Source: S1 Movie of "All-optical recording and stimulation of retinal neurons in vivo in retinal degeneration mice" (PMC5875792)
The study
The authors image a calcium sensor in retinal neurons of living, anaesthetised mice with an adaptive optics scanning light ophthalmoscope, in wild-type mice and in a retinal degeneration model, to measure the neurons' activity during light stimulation.

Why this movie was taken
It is an annotated example recording from a wild-type (C57BL/6J) mouse, used to show how single-cell time courses are extracted. Neurons express GCaMP6s (AAV2, synapsin promoter; grey, brighter when calcium rises), excited by a 488 nm laser that is itself visible light. Focus is on the ganglion cell layer, which also contains displaced amacrine cells. The stimulus is a uniform 365 nm (UV) LED field, square wave at 0.2 Hz. Top right: a square marks when the LED is on. Bottom: stimulus waveform with a red time cursor, axis 0 to 60 (unit not printed; seconds fits 0.2 Hz). Frames are binned 5:1, about 0.2 s each; playback is 4x. The scanned field is about 160 x 215 µm; no scale bar is shown.

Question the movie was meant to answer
Does GCaMP6s fluorescence in individual cells change over the recording, and how does any change relate to the UV stimulus?

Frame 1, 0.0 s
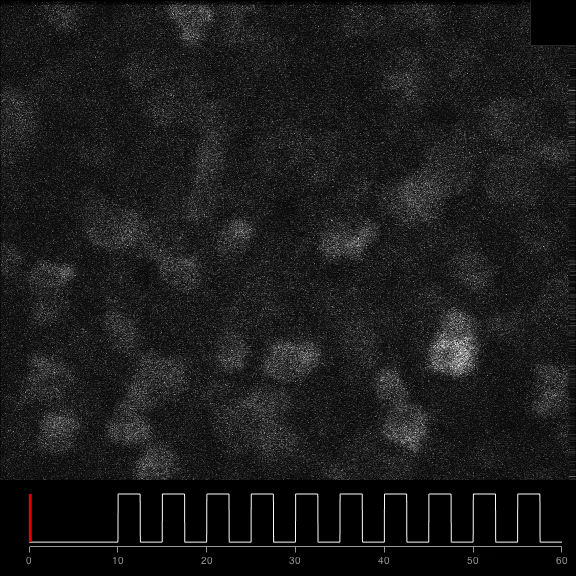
Neurons in the ganglion cell layer of a living retina are in the dark phase before the UV stimulus, and GCaMP6s reports the calcium in their cell bodies. This layer holds ganglion cells, whose axons form the optic nerve, and displaced amacrine cells, which in mice make up roughly half its neurons; brightness alone cannot separate them. None of these cells needs to sense the UV itself: mouse cones carry a UV-sensitive S-opsin (peak near 365 nm), the other opsins also absorb some UV [PMC10040579], and bipolar cells pass the signal on. ON cells should therefore gain calcium when the LED turns on and OFF cells when it turns off, as spiking or depolarisation opens voltage-gated calcium channels. Repeating the step every 5 s tests which cells follow it.

The cursor is at 0, 10 s before the first pulse, and somata of varied size already differ in fluorescence, one pair or lobed cell being brightest. That spread could reflect uneven viral expression, depth relative to focus, or resting calcium, so only change within a cell will be informative. Nor is this true darkness: the 488 nm laser also excites photoreceptors. How long it has been on is not shown, so some of this calcium could already be a response to it.

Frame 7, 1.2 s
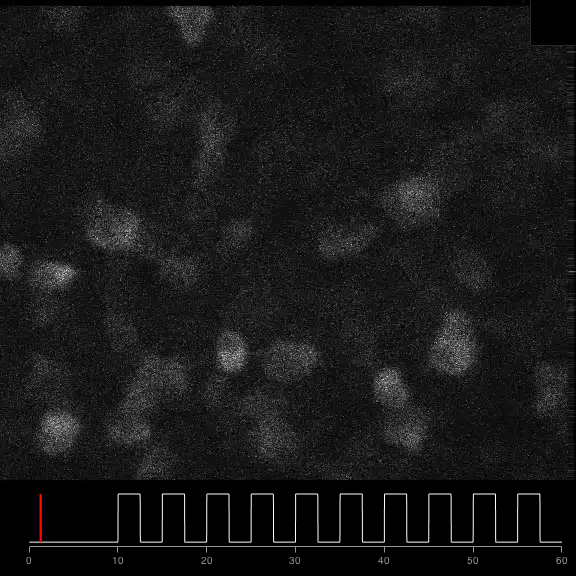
Individual neurons are now shifting their calcium in opposite directions, although the UV LED is still off and its first pulse is almost 9 s away. A small oval soma brightens progressively through 1.2 s, a rounder soma near the edge of the field rises mostly within the first 0.6 s, and a barely visible neighbour at that edge emerges too. Meanwhile the initially brightest cell or pair loses about a third of its fluorescence, and several dimmer somata fade as well.

The likeliest trigger is onset of the 488 nm imaging laser, which rods and cones absorb; in explanted mouse retina, recordings commonly wait at least 10 s after scanning starts for laser-induced activity to subside [PMC13462126]. The fading cells could be OFF cells losing excitation, or ON cells whose brief response to the laser is already ending, and the rising ones could have the reverse identities. Bleaching could add to the dimming but cannot explain the rises; a small focus shift or spontaneous activity remains possible. ON or OFF identity is therefore open, and the UV responses must be judged against this unsettled baseline.

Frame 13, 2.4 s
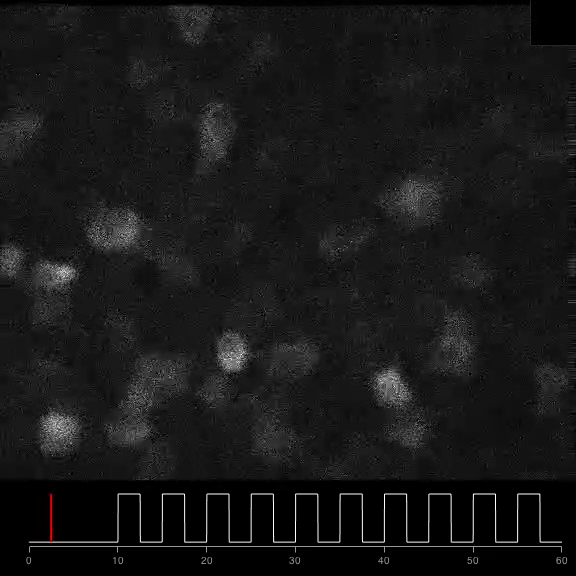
The neurons are still settling into different calcium levels under the steady imaging laser, with the UV LED off. A large pear-shaped soma keeps losing fluorescence from about 1.4 to 2.4 s, and two broader oval somata fade over the same second. Close to the pear-shaped cell, a compact oval soma does the opposite, gaining steadily without levelling off and ending about a third brighter than at 1.2 s; an elongated soma elsewhere also gains contrast. Another compact soma stays bright throughout.

Such opposite changes between near neighbours favour cell-specific activity over uniform bleaching, and the somata keep their positions, though a slight change in focal depth is not excluded. The roughly one-second fade is compatible with calcium being pumped out and slowly released by GCaMP6s once excitation drops. The fading cells could be OFF cells suppressed by the laser, or ON cells whose transient response to its onset is ending; those gaining calcium could be slow ON cells, or OFF cells recovering from an initial suppression. Only the UV steps can help separate these possibilities.

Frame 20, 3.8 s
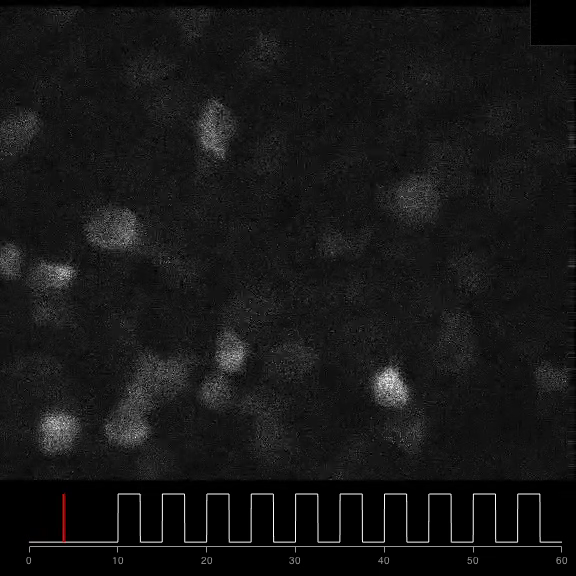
Several neurons are gaining calcium more than two seconds after imaging began, with the UV LED still off, while others keep losing it. The compact soma near the pear-shaped cell continues its climb, gaining about another third by 3.8 s. A small soma touching another compact cell emerges gradually, as does the lower lobe of an irregular group that is probably several overlapping cells. The pear-shaped soma and a broad oval one continue to dim, and a large round one, which had gained slightly at first, now dims too.

These late rises are too slow to be just GCaMP6s lagging behind a brief response to laser onset. They suggest continuing drive, such as light adaptation in the photoreceptor and bipolar circuit, or spontaneous firing. Melanopsin ganglion cells are another possibility, since they respond over seconds and absorb well near 488 nm, but nothing here identifies them. Some somata also look crisper, so a small depth shift could contribute. The pre-stimulus baseline is therefore still drifting, differently in each cell.

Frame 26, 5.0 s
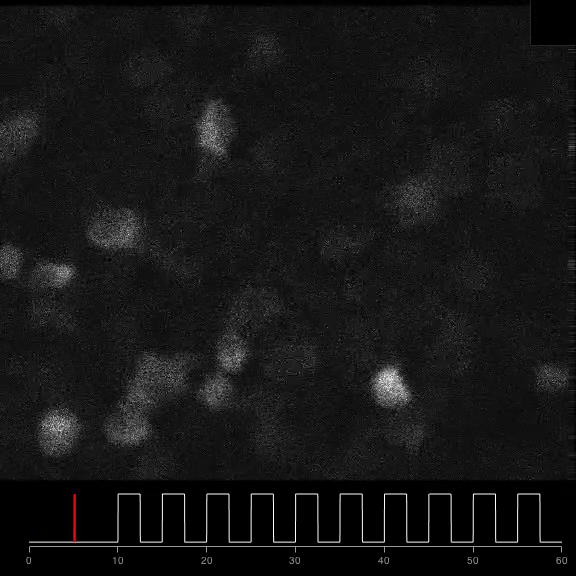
The neurons are approaching a steadier calcium level halfway through the pre-stimulus period: the brightest compact soma has almost stopped climbing by 5.0 s, and most cells change little over this second. This suggests that the initial adjustment to the imaging laser is slowing, though not finished, because two compact somata that were bright early lose roughly 15 to 20% and an elongated one is still gaining. In the touching pair, the upper compact soma is one of those dimming, while its smaller partner, which had been emerging, still rises slightly, so the two now look alike. A broad, faint soma beside them becomes visible by about 4.2 s and persists, and the lower lobe of the irregular group loses a little of its earlier gain.

The upper cell's slow decline probably reflects weakening excitation, with calcium clearance and GCaMP6s unbinding setting the pace. Bleaching alone would not spare its partner. The faint soma may be gaining calcium, but a slight focus change could reveal it too. With no UV delivered yet, these drifts cannot be UV responses.

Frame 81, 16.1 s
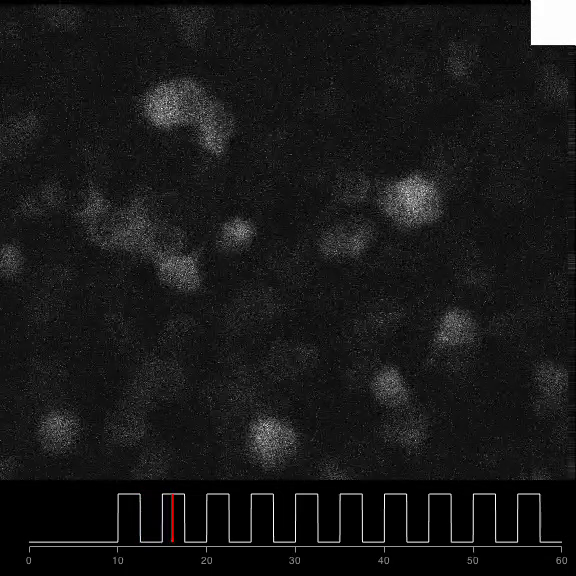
The first UV pulse drives almost the whole visible layer to gain calcium at once, the broadest response so far, and only some of these neurons answer the second pulse. Between 5 and 10 s most cells hold or fade. Then, within about 0.5 to 2.5 s of LED onset at 10 s, roughly 60 of 80 somata brighten, including many that had faded from view, two broad faint somata and the bright elongated one. Their peaks are staggered from about 10.6 to 14 s, and many fade before or soon after LED offset. Neither LED leakage nor a whole-field focus shift easily produces such staggered peaks in unmoved cells. Probably cone signals reach an unadapted circuit, and adaptation or amacrine inhibition then curtails the response.

By 16.1 s a minority responds again. A small compact soma repeats its rise at nearly full size, and a kidney-shaped one peaks about 0.8 s into the pulse, but far more weakly. Two large round somata and the upper cell behave differently: they start rising slowly under the first pulse, keep climbing through the dark phase and rise steeply under the second. That suggests a slowly building ON drive, though cell types remain guesses.

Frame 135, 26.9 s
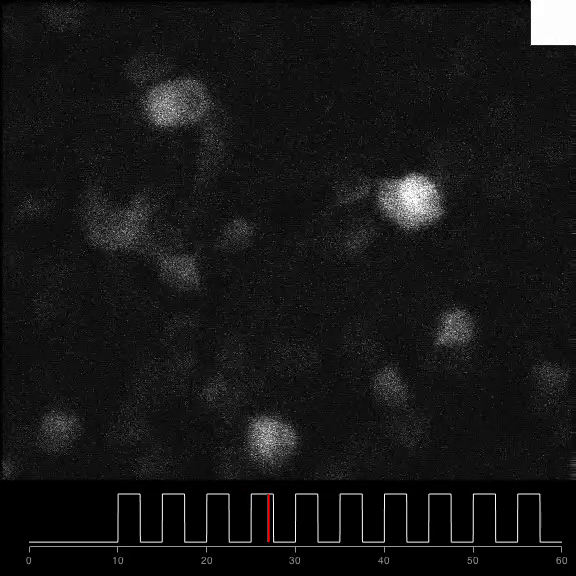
Neurons in this layer now follow the UV with opposite signs, as parallel ON and OFF pathways would predict. The ON-like cells build up first: the brightest large round soma, the upper cell and a lower round one peak at about LED offset in each pulse from 17.5 s, and the brightest grows again from the second pulse to the third. After 22.5 s these three and a smaller wedge-shaped soma lose calcium through the dark phase, are dimmest near LED onset at 25.1 s, and regain fluorescence by 26.9 s.

OFF-like cells join only now. In the dark after the second pulse almost none gained calcium, but after the third about 16 of 80 do, including an oval soma and a previously invisible one beside the upper cell, which more than doubles by 25 s and then fades under UV. Either the circuit needed repeated pulses to settle into this state, or strong early activity had masked it. The slow decays probably reflect calcium clearance and GCaMP6s unbinding as well as falling excitation.

A small compact ON-like soma responds less at each pulse, perhaps through adaptation. Opposite, stimulus-timed changes argue against a simple focus shift, though a depth contribution remains possible.

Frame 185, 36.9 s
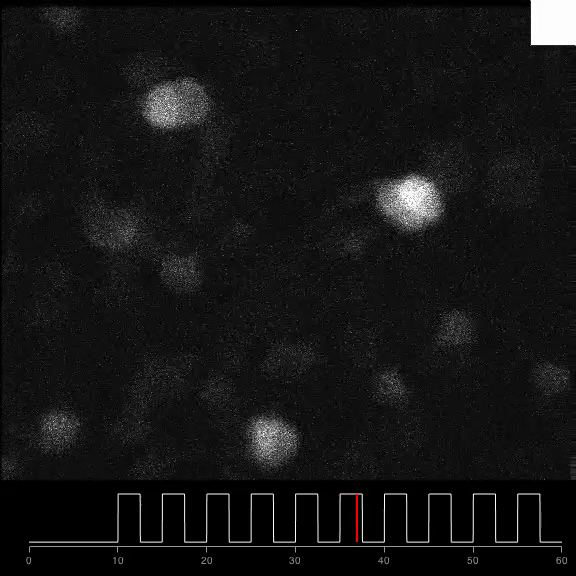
The neurons keep following the UV in opposite directions, now six pulses in, which makes stimulus-driven ON and OFF signalling more convincing. In the dark phase after 32.5 s, the upper cell, the lower round soma and, by a smaller fraction, the brightest soma lose calcium, reaching a minimum near LED onset at 35.1 s. Under UV they regain half of the loss within about a second, somewhat faster than they lose half of it in darkness, as expected when calcium entry outpaces clearance and GCaMP6s unbinding. The oval soma, the faint soma beside the upper cell and two broad, faint somata near the brightest cell do the reverse, emerging in darkness and fading under UV, probably through OFF input. The broad pair's swing has grown since 26.9 s.

At matched phase, the brightest and lower round somata are about as bright at 36.9 s as at 26.9 s, but the wedge-shaped soma has lost about half its fluorescence and a small compact one has nearly vanished. Since the large ON-like cells keep their responses, cell-specific adaptation could explain this; a small local depth shift remains possible.

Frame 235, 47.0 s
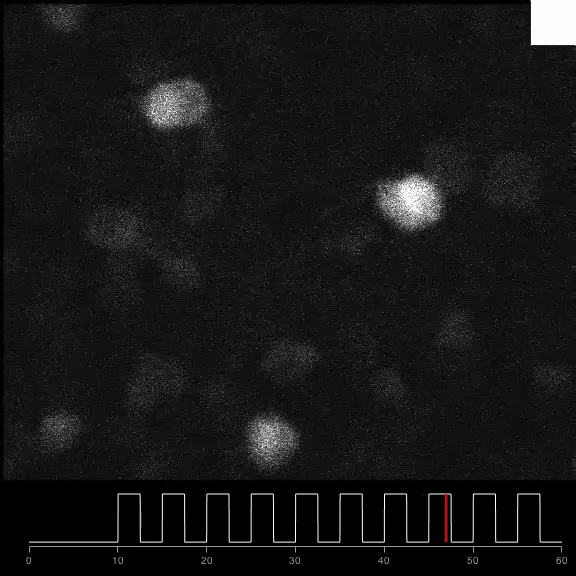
The neurons still follow the UV at the eighth pulse, so both response polarities have survived repeated stimulation. The two broad somata near the brightest cell are dim at LED offset, at 42.5 s. They gain calcium clearly by 43.7 s, peak around 44.5 to 45.2 s, then fade through 47.0 s. The oval soma and the faint one beside the upper cell show a similar OFF-like pattern. The upper cell, the large round soma and, partly, the brightest cell do the opposite, with minima near LED onset and recovery starting by 45.8 s. OFF fluorescence outlasting LED onset fits slow calcium clearance and GCaMP6s unbinding, so it need not mean continued firing.

At matched phase, several small compact somata are weaker than at 36.9 s, while several broad ones are stronger. Adaptation could lower some responses, but this size-related exchange also suits a slow focus shift; the faster, stimulus-locked reversals are harder to explain that way.

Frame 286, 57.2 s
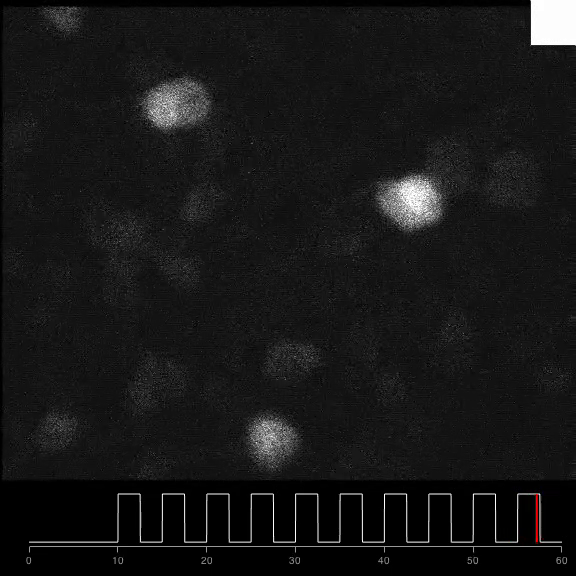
Late in the tenth and last UV pulse, the neurons still follow the light in opposite directions, so both response types last through the whole stimulus train. After LED offset at 52.5 s, the two broad somata beside the brightest cell gain calcium from about 53.4 s, stay high through 55.4 s and fade by 57.2 s. The brightest cell does the reverse, falling to a low near 55.2 s and recovering under UV, as do the upper and lower bright cells, which each swing by about a third. Because touching neighbours in the same uniform field move oppositely, shared light scatter or focus cannot easily explain this. It probably reflects different bipolar input: glutamate released in darkness suppresses ON bipolar cells through mGluR6 and excites OFF bipolar cells through ionotropic receptors. Amacrine inhibition could also contribute.

At similar phase, the upper and lower bright cells match 47.0 s, arguing against strong bleaching; the brightest does too, but its centre reaches the display limit at each peak. Some faint compact cells are weaker, through adaptation or a slight depth shift. Ganglion and amacrine cells remain indistinguishable.

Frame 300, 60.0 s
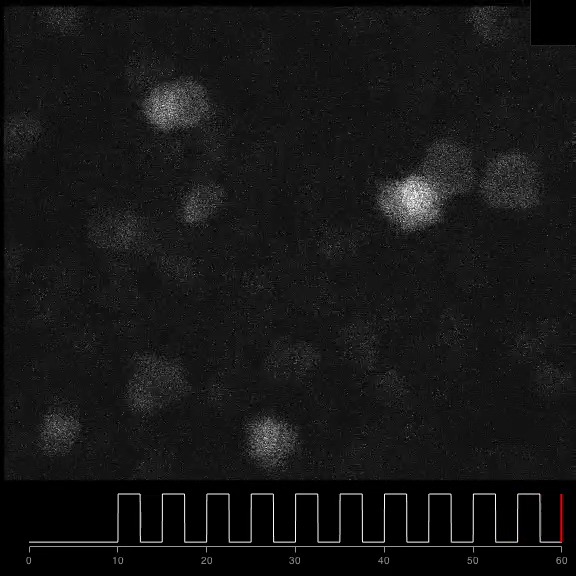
The last UV pulse has ended, and the neurons swap calcium states once more, completing a tenth light-dark cycle. After LED offset at 57.5 s, the two broad somata beside the brightest cell begin to gain calcium at about 58.2 to 58.6 s and are still high at 60.0 s. The small oval soma and a broad one near the bright lower cell also rise. The brightest cell and the upper cell decline gradually, and a dim oval soma above the lower cell fades, all as expected for ON cells losing drive.

The OFF-like rise builds over more than a second, longer than GCaMP6s lag alone would probably require, so it suggests sustained firing or depolarisation rather than one brief burst. It occurs while the 488 nm laser stays on. Mouse S-opsin absorbs that wavelength poorly, so UV cone signals probably remain free to modulate the circuit. Single-cell fluorescence therefore does follow the stimulus, with both polarities, but the recording cannot show which synapses set them.

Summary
Photoreceptor signals pass through bipolar cells to ganglion and displaced amacrine cells, where excitation raises the calcium that GCaMP6s reports. From 0 to 5.0 s, with the LED off, most neurons lost calcium and some gained it, probably because of the 488 nm laser. At the first UV pulse (10–12.5 s) about 64 of 79 somata brightened, with staggered peaks, and most then faded. Only about a quarter of these rose again at the second pulse. The brightest cell of the later movie started rising late in the first pulse, climbed on through the dark, and from about 17.5 s peaked near each LED offset and fell to a minimum near the next onset, as ON input would predict. An upper and a lower cell did the same. OFF-like cells joined after the third pulse: from 22.5 s, about 16 somata gained calcium in darkness and faded under UV. Two broad cells beside the brightest one did so with a growing swing until 60.0 s, while several compact cells of both polarities weakened. GCaMP6s binding and calcium clearance make fluorescence lag excitation. The circuits behind each polarity are inferred.

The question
Yes, individual cells change, and several follow the UV. The kymograph gives the clearest evidence: the brightest cell peaks about every 5 s, near LED offset, from 17.5 to 57.5 s. Comparing 47.0 s (LED on) with 60.0 s (LED off) shows both polarities: that cell is brighter under UV, while two broad neighbours are brighter in darkness. Opposite, repeated changes within one uniform field, in cells that keep their positions, argue against LED leakage, bleaching or a simple focus shift. The movie therefore answers clearly that stimulus-locked responses exist, but only partly what each cell does. Baselines drift before 10 s, the first-pulse response mostly does not repeat, the brightest cell reaches the display limit at its peaks, and depth may contribute. Cell type and synaptic mechanism are not answered.

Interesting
1. The first UV pulse excites cells that later behave as OFF-like. Of 14 somata with a clear OFF-like rhythm after 35 s, 11 rose during the first pulse, mostly peaking about 1 s after LED onset, and the dark-phase rise appeared only after the third pulse. These cells could have mixed ON-OFF input, or UV adaptation could change which input dominates. The change is clear, its cause uncertain. Repeat the train after long UV-free gaps, then with ON bipolar cells blocked.

2. ON-like cells follow different courses. The brightest, upper and lower cells build up and then hold, with troughs well above their 10 s level. A kidney-shaped soma instead peaks about 1 s after each onset, ever more weakly, and a small compact one fades over about six pulses. Some neurons may accumulate drive or calcium while others habituate. Confidence is moderate, since depth could alter size but less easily timing. Vary the dark interval while a calcium-insensitive label tracks depth.

3. The laser and UV may act oppositely on the same cells. Of 18 ON-like cells at 20–35 s, 15 had dimmed by about 4 s under the laser and none had gained, while 9 of 16 OFF-like cells had gained. The ON cells could be recovering from a laser-onset burst and the OFF cells from suppression. Colour opponency is another possibility, but its reported prevalence in mouse varies from about 3% to 30% of cells [PMC10040579]. Confidence is moderate to low. Record from before laser onset, or image with two-photon infrared excitation.

